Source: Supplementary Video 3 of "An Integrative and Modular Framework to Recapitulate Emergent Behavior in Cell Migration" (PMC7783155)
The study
The authors film spheroids (compact clusters) of the human glioblastoma cell line U87 placed on a coated surface, track single cells, and build a computer model of how individual cell movements add up to the behaviour of the whole colony.

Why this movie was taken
It is part of the basic description of the migration assay, made before the model was built. A spheroid in fresh serum-free medium was left about half an hour to attach to a Geltrex (extracellular matrix) coating, on which cells move in two dimensions. No drug treatment is mentioned. The line carries a nuclear H2B-GFP marker, but this movie is a single bright-field panel, so no fluorescence is seen. Some cells may look darker or lighter than others; the paper does not explain this. 10× objective, one frame every 10 min; the printed clock (hours:minutes) runs from 00:00 to 22:50. Scale bar 100 µm.

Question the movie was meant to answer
How do the cells of a spheroid behave over about a day on this surface, in shape, position and relation to one another?

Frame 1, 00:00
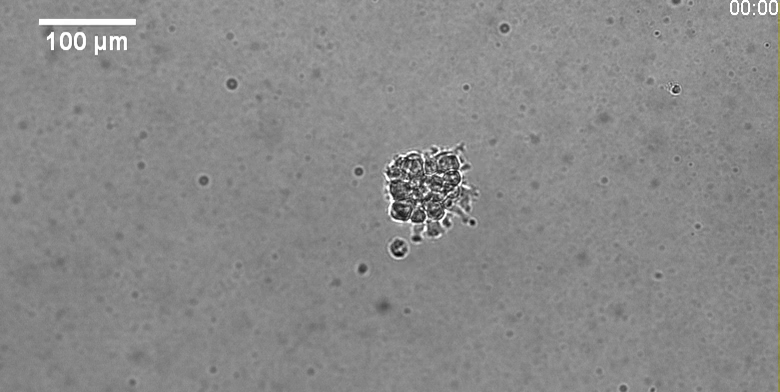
The system is a small spheroid of U87 glioblastoma cells that has just changed surroundings, from a cluster held together by cell–cell adhesion to one resting on an adhesive matrix. Geltrex is rich in laminin and collagen IV, which glioma cells are known to bind through integrins. Those contacts let actin-driven protrusions grip the surface and myosin pull the cell body after them. Each cell is therefore caught between holding its neighbours and crawling onto free matrix. The experiment asks how that balance plays out over a day, and how individual movements shape the colony.

At present cohesion still dominates. The cluster is only about 80 µm across, and most of its roughly fifteen to twenty visible cells remain rounded and packed against one another, with bright refractile borders suggesting thick, unspread bodies. Attachment has nevertheless begun: edge cells already extend short, thin processes and flat lobes onto the coating, mostly along one flank and the adjoining underside, so spreading starts unevenly. This probably reflects which cells touched down first during the half hour of settling. One round body lies just outside the cluster, without protrusions; it could be an unattached cell or a dying one, and a single frame cannot tell.

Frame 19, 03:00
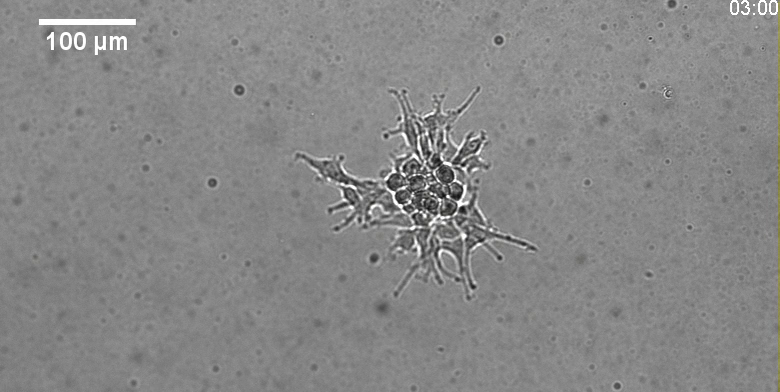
Adhesion to matrix is now winning at the edge of the cluster. Rim cells have flattened, polarised and started crawling outward, stretching the colony to roughly 250 µm, while a core of rounded cells about 80 µm wide remains. The uneven start evened out within an hour, when cells on all sides had radial processes, so the early bias probably reflected contact timing. Protrusion came first: long thin processes reached out, then spindle-shaped bodies followed. On the flank opposite the early spreading, the leading tip advanced nearly 30 µm per hour over the last two hours, with followers behind it still connected to the core; other tips stalled.

The colony is also pulling its matrix in. Specks in or on the coating, 100–200 µm from the colony's centre, moved about 10 µm inward from all sides over these three hours; those beyond 300 µm moved about 3 µm. Traction by the crawling cells probably does this, although glioblastoma spheroids embedded in collagen also draw matrix in before any cell migrates [PMC11069407].

Spread plus rounded cells now exceed my first count, so cells were hidden beneath the top layer. The core cells probably stay round because neighbours block their access to matrix. The loose round body never attached and drifted away.

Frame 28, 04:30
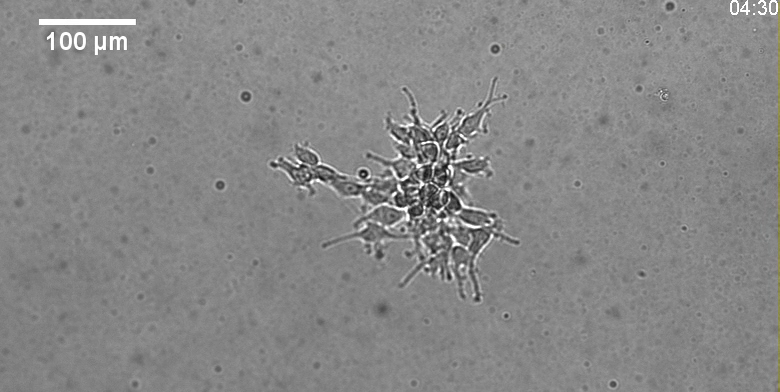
The colony is now feeding itself from its core: rounded cells are dropping onto matrix and flattening as the rim moves aside. The clump thins and loses its compact outline, fewer round cells remain, and broad bodies fill the gaps between former radial processes. This supports crowding, rather than an inability to spread, as what kept core cells round.

Overall span stays near 250 µm because gains and losses offset. The leading arm gained about 25 µm, slower than before, while a process on the opposite, lower flank pulled back about 20 µm, as expected if tips probe and weak adhesions release. Below the leading arm, a cell with several processes now has one dominant extension, probably reflecting competition between protrusions for actin and adhesion.

The leading arm has become a chain, with a second body beside its tip cell. A follower catching up is likely; I see no mitotic rounding, though division isn't excluded. No spread cell has clearly broken free, so cell–cell contacts still hold.

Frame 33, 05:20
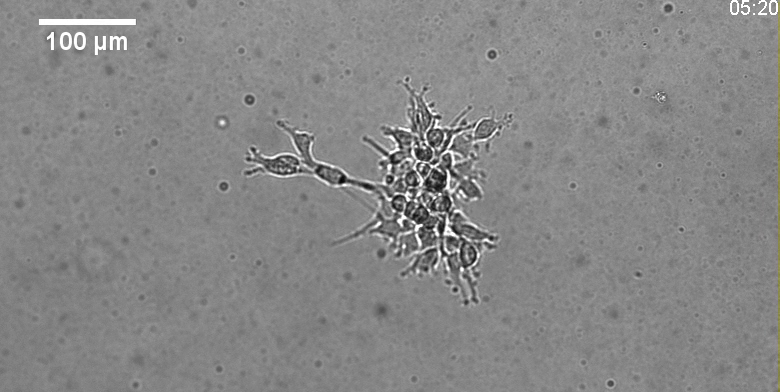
Cells at the rim are now separating by how strongly they polarise, and two groups are straining their links to the colony. The leading chain advanced about 25 µm in 50 minutes, a return to roughly its early pace. Its two front cells form a fork ahead of a spindle-shaped follower. The bridge behind them was broad and is now a thin strand, because base cells drew back toward the core while the chain crawled on. Traction at the front is probably stretching that link, but it has not broken.

At the upper flank away from the chain, a spindle cell moved outward, lost its long process and put new ones out sideways, leaving only a slender trailing connection. It repolarised within about 20 minutes, perhaps as its rear released.

Elsewhere several processes shortened and a broad cell below the chain pulled in. About ten distinct round cells now occupy a looser core, so my earlier picture of steady depletion was too simple: flattening may be reversible, or hidden cells surfaced.

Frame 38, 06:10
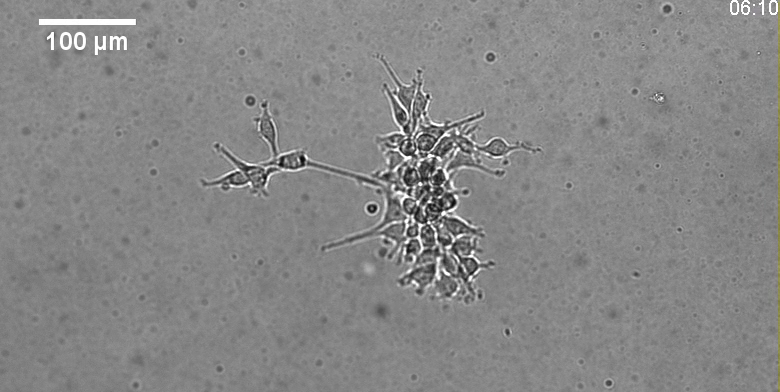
The leading group is now migrating as a nearly detached unit, anchored by one cell process. Its front advanced about 45 µm in 50 minutes, steadily and faster than before. The spindle-shaped follower kept pace, so the link to the core lengthened from about 35 to 80 µm. A finer strand beside it disappeared within half an hour, probably releasing or retracting, while the main tether held. That tether is probably largely the follower's trailing process, whose end has not let go.

The frontmost cell spread several processes, and two bodies are now suggested there. I see no clear mitotic rounding, so an overlapped neighbour is one explanation.

Spindle cells at the upper end fanned outward, reaching about 25–30 µm farther. The spindle at the upper flank redirected its main process without travelling far, so repolarisation alone does not ensure migration. Lower cells broadened with little net advance, and round cells persist in the core, so dispersal remains uneven.

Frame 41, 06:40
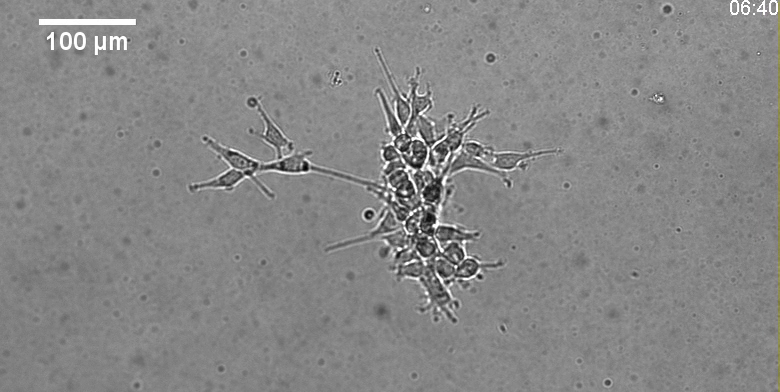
The leading group has mostly stopped travelling and is reorganising at its front. Its foremost tip gained only 10–15 µm in 30 minutes, while the follower and its roughly 80 µm tether barely changed. That supports the tether acting as a persistent anchor, although opposing pulls within the group could also hold the follower in place. The two suspected front bodies are now clearly separate spindle cells diverging from a shared junction, favouring overlapped neighbours over a division I missed.

Outward movement has shifted to other edges. On the flank opposite the tether, a spindle cell advanced its body by about 15 µm and its tip by over 20 µm. At the lower end, one cell elongated outward by about 20 µm, so my note of little net advance there no longer holds.

Nearby lower cells drew in and look rounder, which fits reversible spreading. Round core cells exchanged positions without emptying the core, so cohesion still permits neighbour rearrangement.

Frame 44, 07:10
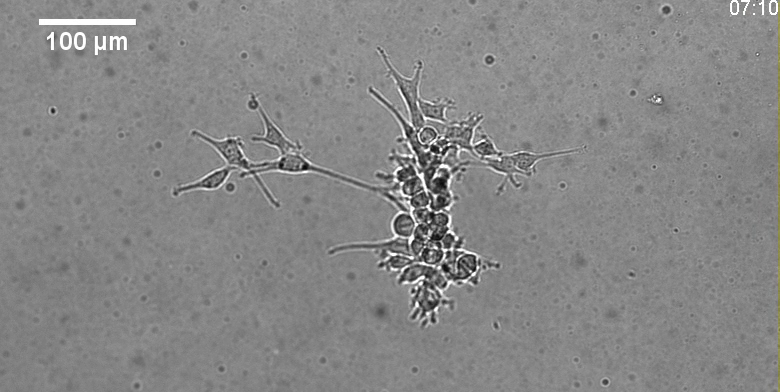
At least one cell is now probably dividing, the first convincing mitosis in this movie. On the flank below the tether's base, a spread, angular cell domed up and became a smooth sphere within about 20 minutes, reaching about 20 µm across, and now shows a faint band across its middle. That fits retraction fibres replacing broad adhesions, cortical tension rounding the cell, and chromosomes aligning at metaphase. A cell on the opposite lower flank has also rounded and shows a diagonal bar, so it may be dividing too, and some rounding I read as reversible spreading could be mitotic preparation. Neither has split yet.

Migration continues beside this. The outer spindle cell opposite the tether advanced its tip about 25 µm and body about 15 µm, with followers behind. The upper core has narrowed as cells there flattened outward. The leading group's front cells edged away while their follower stayed put, thinning the links between them; the tether still holds. The cell elongated at the lower end has shortened into a broad, spiky body, so that outward move was not sustained. The surrounding matrix has meanwhile kept moving inward at roughly 3 µm per hour, now about 25 µm in all at 100–200 µm from the centre, so the colony pulls steadily as its cells spread.

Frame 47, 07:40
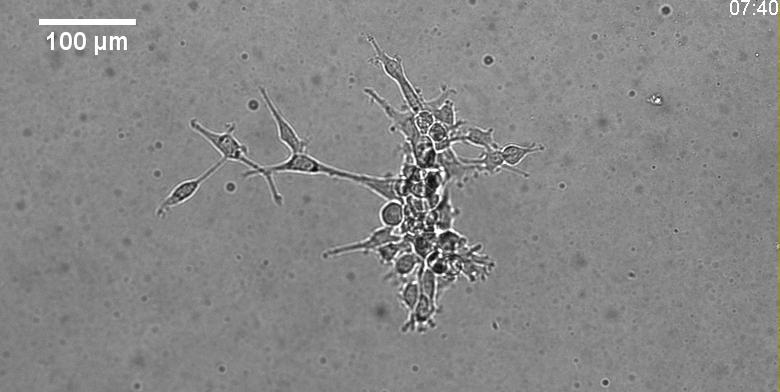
The colony's front is dividing labour unevenly: one cell strides out while another loses its grip. In the leading group, the lower front cell moved its body nearly 30 µm outward, reducing its link to its partner to a thin strand, while the follower barely moved. The tether holds and now widens into a flattened triangle at its base, probably a core cell spreading there.

Opposite, the outer spindle cell kept its long process for ten minutes, then lost about 45 µm of reach within the next ten. Its body rounded and slipped back slightly, fitting front adhesions failing under contraction. At the upper end, a forked cell dropped one branch and its body surged outward along the other, supporting competition between protrusions.

The mitotic sphere stays round without a furrow and its band is less distinct, so it may be delayed, or its spindle may have tilted. The second candidate has become crowded, and its bar could have been a cell boundary. The lower end's broad, spiky body has resolved into several elongated cells, so I probably mistook overlapping neighbours for one cell.

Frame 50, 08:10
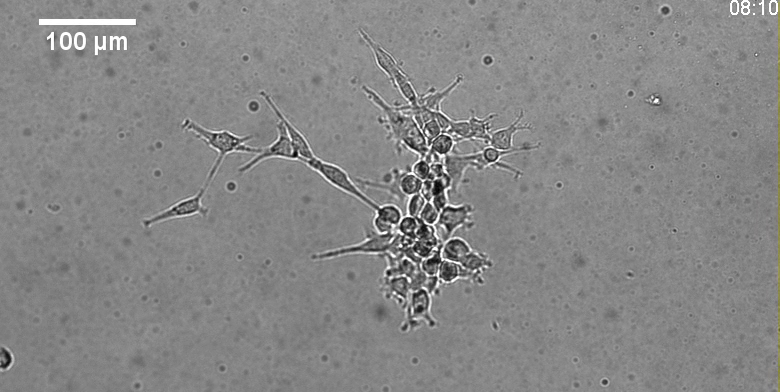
The colony is feeding a new cell into the leading arm while another cell divides beside it. The flattened cell at the tether's base became a spindle and moved its body about 40 µm outward in 20 minutes, leaving its tapered rear anchored at the mitotic cell. This confirms that a core cell was spreading there, and shows the tether is no longer mainly the follower's trailing process. It may be using the existing strand as a guide. The follower also moved about 20 µm outward, so the anchor has partly yielded.

The mitotic sphere now has two lobes with a curved boundary between them, most likely cytokinesis, roughly 80 minutes after rounding. My suspicion of a lasting delay therefore looks wrong.

The core has loosened into a narrow string of distinct round cells, probably because outward-moving neighbours uncovered or stretched it. On the lower flank opposite the tether, a spread cell rounded within about ten minutes; it may be entering mitosis or merely losing adhesion.

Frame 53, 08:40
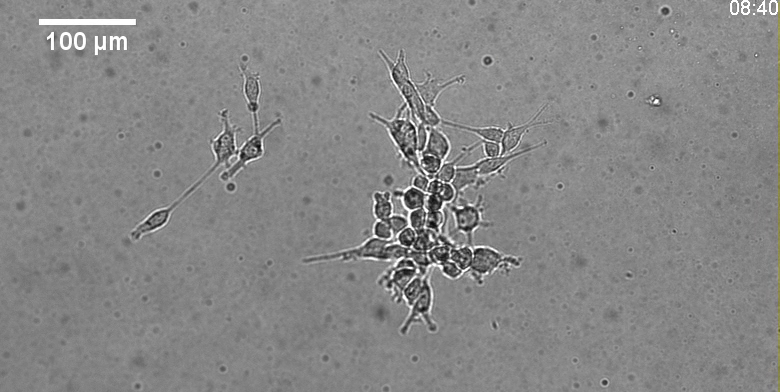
The leading group has broken away from the colony: its last tether failed between 08:30 and 08:40. The follower had already moved about 20 µm toward the front, drawing its link to the new spindle cell into a thin strand. Once the link was gone, that spindle's body shifted about 55 µm back to the core within ten minutes and shortened into a stubby cell. This fits elastic and myosin-driven recoil, with its front grip failing while its rear stayed held. My reading that a cell was being fed into the arm did not last.

The freed group contains four cells. The outermost is the upper prong of the original fork: it remained a separate cell, drew up against the follower by about 07:20, and has now slid outward, joined only by a short strand. The lower front cell advanced about 35 µm, stretching its own link. The surrounding matrix moved inward by less than 1 µm over this half hour, well below its earlier pace of about 3 µm per hour; weaker pull or an already strained matrix could explain that.

The mitotic cell has clearly produced two adjacent round daughters, confirming cytokinesis. The rounded cell on the lower flank apparently re-spread within ten minutes, favouring transient loss of adhesion over mitosis. The upper spindle's tip retracted about 30 µm and forked.

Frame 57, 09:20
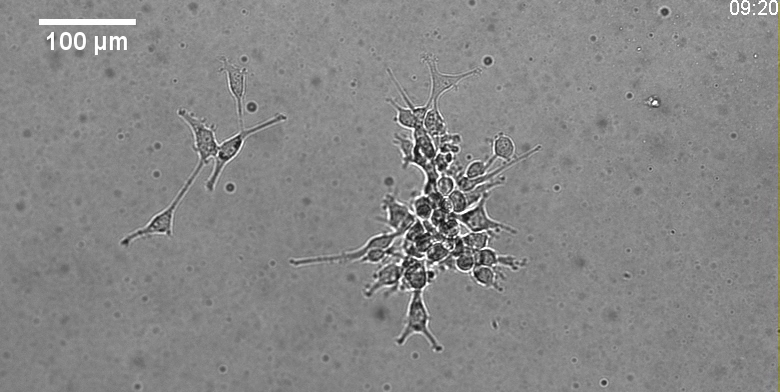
The upper core probably holds a second dividing cell, although its outcome is uncertain. A broad cell rounded by 08:50 into a sphere about 20 µm wide with a metaphase-like band across it. The band was hard to see at 09:10, and ten minutes later two small, strongly blebbing clusters lay along the axis expected for division. Mitotic exit with blebs forming where the cortex detaches from the membrane fits, but the fragmented outline could also mean death after a failed mitosis.

Freedom from the tether did not produce a sprint. The detached cells stayed linked and most bodies moved about 15–20 µm outward. The lower front body stalled while its partner approached, shortening their strand.

At the upper end, one spindle body steadily slid back about 45 µm, leaving a thin process, while its flat neighbour held position and extended branches. A cell on the flank beside it rounded onto a stalk as a fine bridge disappeared. The lowest cell advanced about 15 µm, and round core cells clustered again, so dispersal remains reversible.

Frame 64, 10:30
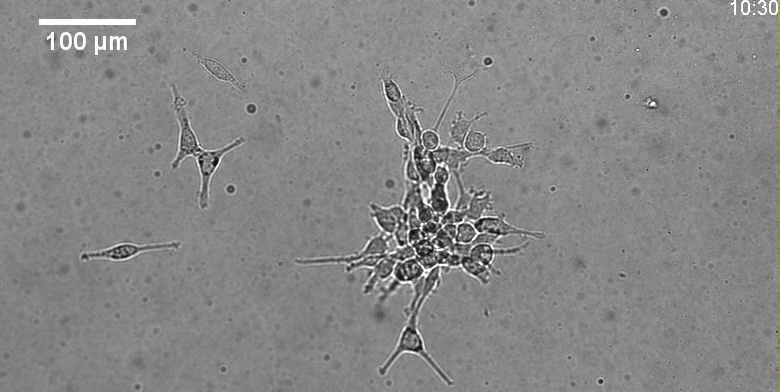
The detached group has broken up further: its lower front and outermost cells let go by 09:30, leaving two still joined. The lower cell's stretched rear snapped in, and its body travelled about 35 µm within 20 minutes. It then grew a second process backward and slowed to about 15 µm over the next 50 minutes, fitting stored tension released first and opposed traction afterwards. Isolation therefore doesn't guarantee fast travel here.

At the upper end, the spindle that had slid back moved its body about 30 µm outward along its retained process, with another body close behind. Its flat neighbour drew in to a spindle by 09:40, then flattened and branched again, keeping its thin body near the outer end while its rear stretched into a long process ending at a round cell. The upper arm's neck has opened into strands around a narrow cell column, so it may separate next.

The blebbing pair gave way to smooth bodies by 09:30, favouring successful division over death, though crowding prevents certainty. The lowest cell advanced about 25–30 µm, drawing out a link to an elongated follower.

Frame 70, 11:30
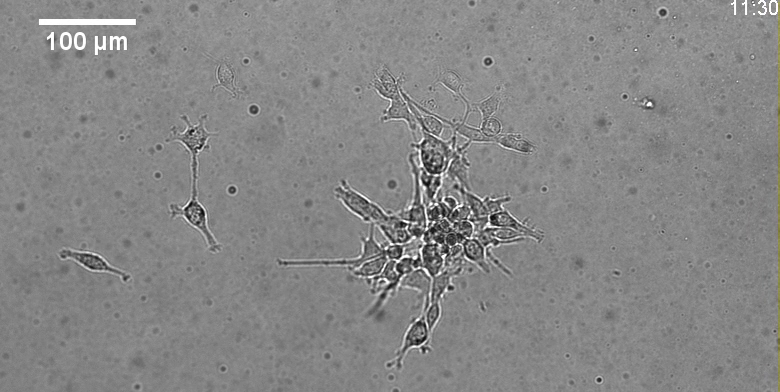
Cells outside the core are now gaining or losing ground as they settle competition between their processes. The lone cell collapsed its backward process by 10:50, passed through a three-pronged shape and became a spindle again; its body moved about 35 µm farther out over the hour, supporting opposed traction as its earlier brake. In the detached pair, the lower cell lost a side process and crawled about 50 µm tangentially, not farther from the colony. Its partner rounded into a spiky, unpolarised body and slid back, yet their stretched strand holds.

The lowest cell kept its fork until 11:10, then lost both arms and slipped back about 15 µm before growing one new process. Its follower slid outward to meet it, so their spacing closed from both ends.

A spindle on the flank facing the escapees extended about 40 µm. At the upper neck, round cells rejoined the core, leaving thin links below a large body, but the arm remains attached. The flat cell with the long trailing process alternated between a compact and a spread body, still held by that process, so outward protrusion there has not freed its rear.

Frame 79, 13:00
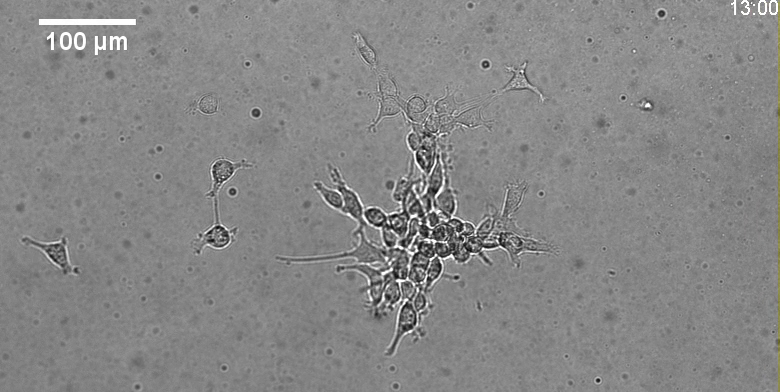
Single cells are leaving the colony by alternating between outward crawling and sudden rear release. At the upper end, an outward-stretched cell shortened and separated its body from its neighbours by 12:30, then spread into a multipolar shape; a fine strand may still trail behind it. Another tip cell moved about 35 µm outward on a thinning connection. Both fit front traction pulling weakened adhesions apart.

Release also drove the lone escapee: its rear collapsed between 12:00 and 12:20 as its body jumped outward, but it slowed as opposing processes regrew. The detached pair stretched apart until 12:20, then shortened their strand and rounded, ending nearer the colony, so separation doesn't commit cells to leaving. The outermost cell also rounded by 13:00; adhesion loss or early mitosis could explain this.

My expectation that the upper arm would separate looks wrong so far, because elongated bodies have refilled its neck. The spindle facing the escapees now shows two bodies, perhaps previously overlapped neighbours, though division isn't excluded.

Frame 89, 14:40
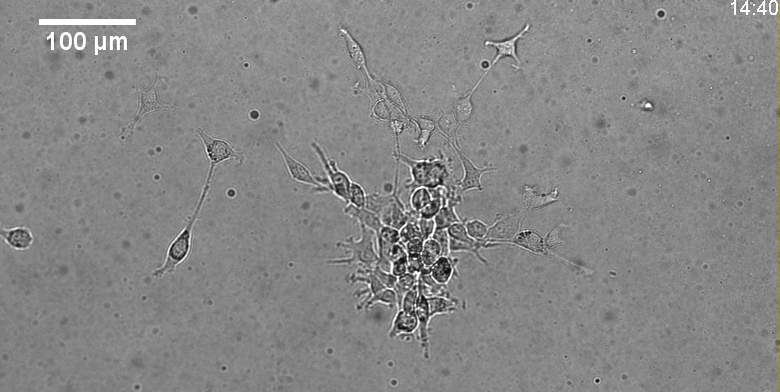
The colony is splitting in two directions at once: cells in the upper neck contract back to the core while the outer arm is left on fine links. The neck's large, spiky body, probably several overlapping cells, sat almost isolated at 14:10–14:20, then merged with a rounded cell column above the core by 14:40. Cohesion and contraction probably outweighed grip there, so my earlier picture of a refilled neck did not last.

The upper multipolar cell had not escaped, because a strand still joins it to the arm. Another body now lies along that strand, probably following it, while the front cell moved about 35–40 µm.

The outermost escapee spread again and moved roughly 60 µm without dividing, favouring adhesion loss over mitosis. The detached pair stretched from about 65 to 110 µm apart, yet their link holds. The lone cell advanced about 40 µm, then rounded. At the core's flank, a long process persisted until 14:20 and then lost about 50 µm within 20 minutes, suggesting abrupt release rather than gradual shortening.

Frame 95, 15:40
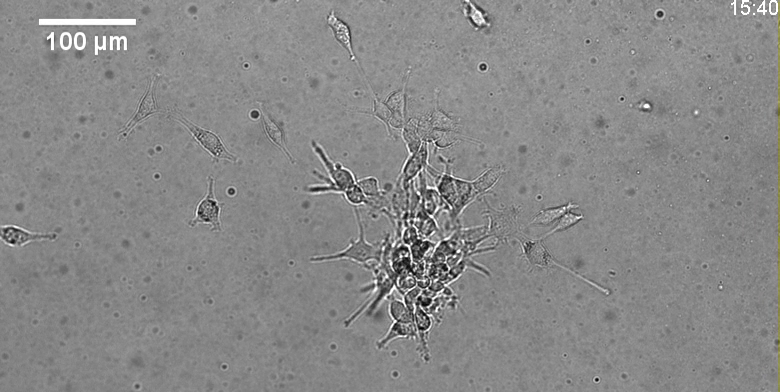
Two overstretched links have snapped, turning tension into separation. The detached pair's strand was failing by 14:50 as its lower cell recoiled about 35 µm toward its partner and rounded; by 15:00 it was gone. The rounded cell drifted another 15–20 µm, partly back toward the colony, then regrew processes by 15:40 without dividing, which fits lost rear grip rather than mitosis. Its former partner became a spindle and reached the outermost escapee with a thin process, so separated cells can touch again.

The upper multipolar cell lost its strand between 14:50 and 15:00 and kept moving outward, so it is now truly free. Its follower fell back and flattened into the arm. The spindle facing the escapees also left, travelling about 40 µm.

My picture of the colony splitting at the upper neck did not hold: arm bodies moved back as core cells elongated outward, closing the gap. The core's large spiky body flattened, and a neighbouring branched cell joined it, so cohesion still recaptures cells while others escape.

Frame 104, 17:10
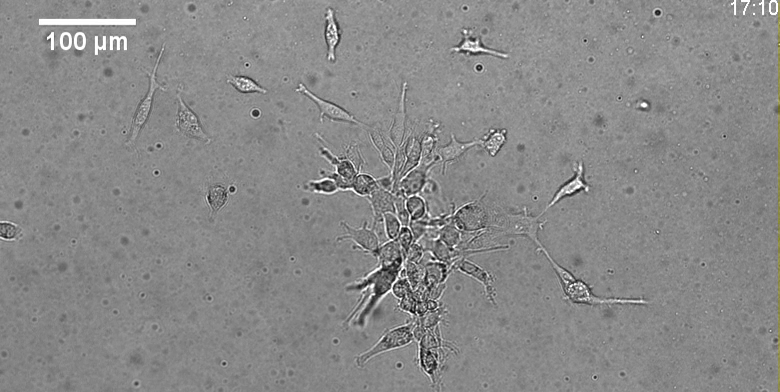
The colony is loosening its core while neighbours pass cells between contacts at its edge. Compact round cells at 16:00–16:10 gave way to a longer, more open column, as cells elongated outward and the lowest process advanced about 20–25 µm. Access to free matrix as neighbours moved probably allowed this.

On the flank facing away from the escapees, a forked cell touched an outer spindle by 16:20, separated from it and rounded by 16:40, then was met by a process from the upper arm. Contacts there are evidently brief and exchangeable. Below it, a cell with a long leading process carried its body about 55 µm outward; a once-rounded neighbour spread and closed in behind, still linked to the flank.

Another upper-arm cell has stretched into a near-detached spindle. Escape remains reversible: the farthest upper cell crawled about 30 µm back. The spindle that left the escapee-facing flank lost its long process by 16:00 yet travelled about 50 µm, whereas the recoiled cell rounded and stalled, so shortening alone doesn't predict stalling.

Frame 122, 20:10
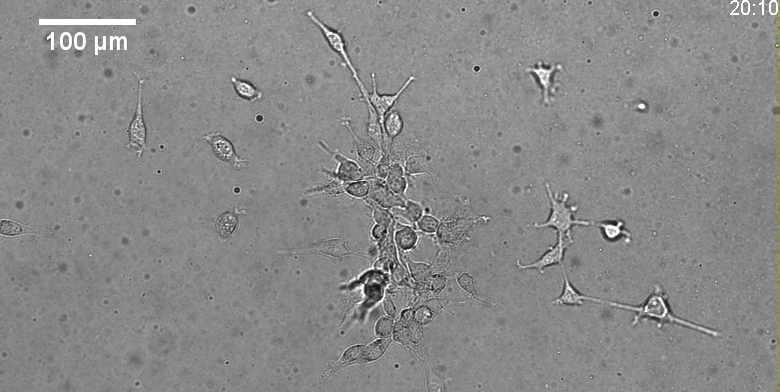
A second multicellular group has left the colony, this time on the flank opposite the first escapees. Its broad inner cell kept only thin strands to the core at 18:10; by 18:40 they were gone, and it drew in star-shaped processes. An elongated body visible along those strands from about 18:00 left with it, so the extra cell beside it is a neighbour drawn out from the core side rather than a division. The far lower cell travelled about 80 µm from 17:10 to 20:10, probably adding outward traction. Its follower, which had lain against it, slid the other way, about 50 µm back along their shared strand to the star-shaped cell between 18:20 and 19:00. Five linked bodies remain, so cell–cell contacts outlasted the link to the core and also served as a path within the group. The core cell left behind spread along the flank, then broadened again.

Reattachment is happening too. The near-detached upper spindle rounded by 17:40, re-extended, and by 18:40 had apparently met the free cell above it; their connection still holds, so that escape was not final. The neighbouring arm pair fell back about 50 µm between 18:10 and 18:40, suggesting lost front grip. Meanwhile the core has opened into strands around gaps, and one first-group escapee has drifted about 40 µm back.

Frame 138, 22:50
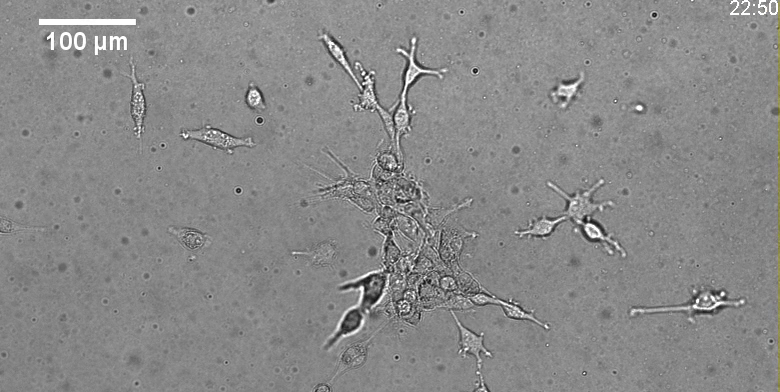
The colony ends the day exchanging cells with its surroundings, as contacts break and re-form. The second escaped group split: its outer link failed between 21:00 and 21:30, after which the far cell rounded, regrew processes and settled about 50 µm farther out. Its small triangular partner went the other way, lost touch with the remaining three cells by 22:00, and by 22:20 met a process from the core's flank. A second body now lies along that bridge, so recapture can also give a neighbour a route outward.

The upper end did the same. The outer spindle had lost its link by 20:40, so my note that the connection held did not last; an arm cell reached out and rejoined it by 22:00, then contracted into a spiky body.

Two dark bodies on the core's flank separated into a short chain; overlap is likelier than an unseen division. A bright round core cell preceded two adjoining bodies by 22:20, possibly a division. Overall, adhesion to matrix disperses cells, yet cohesion keeps retrieving some, so the core spreads without emptying.

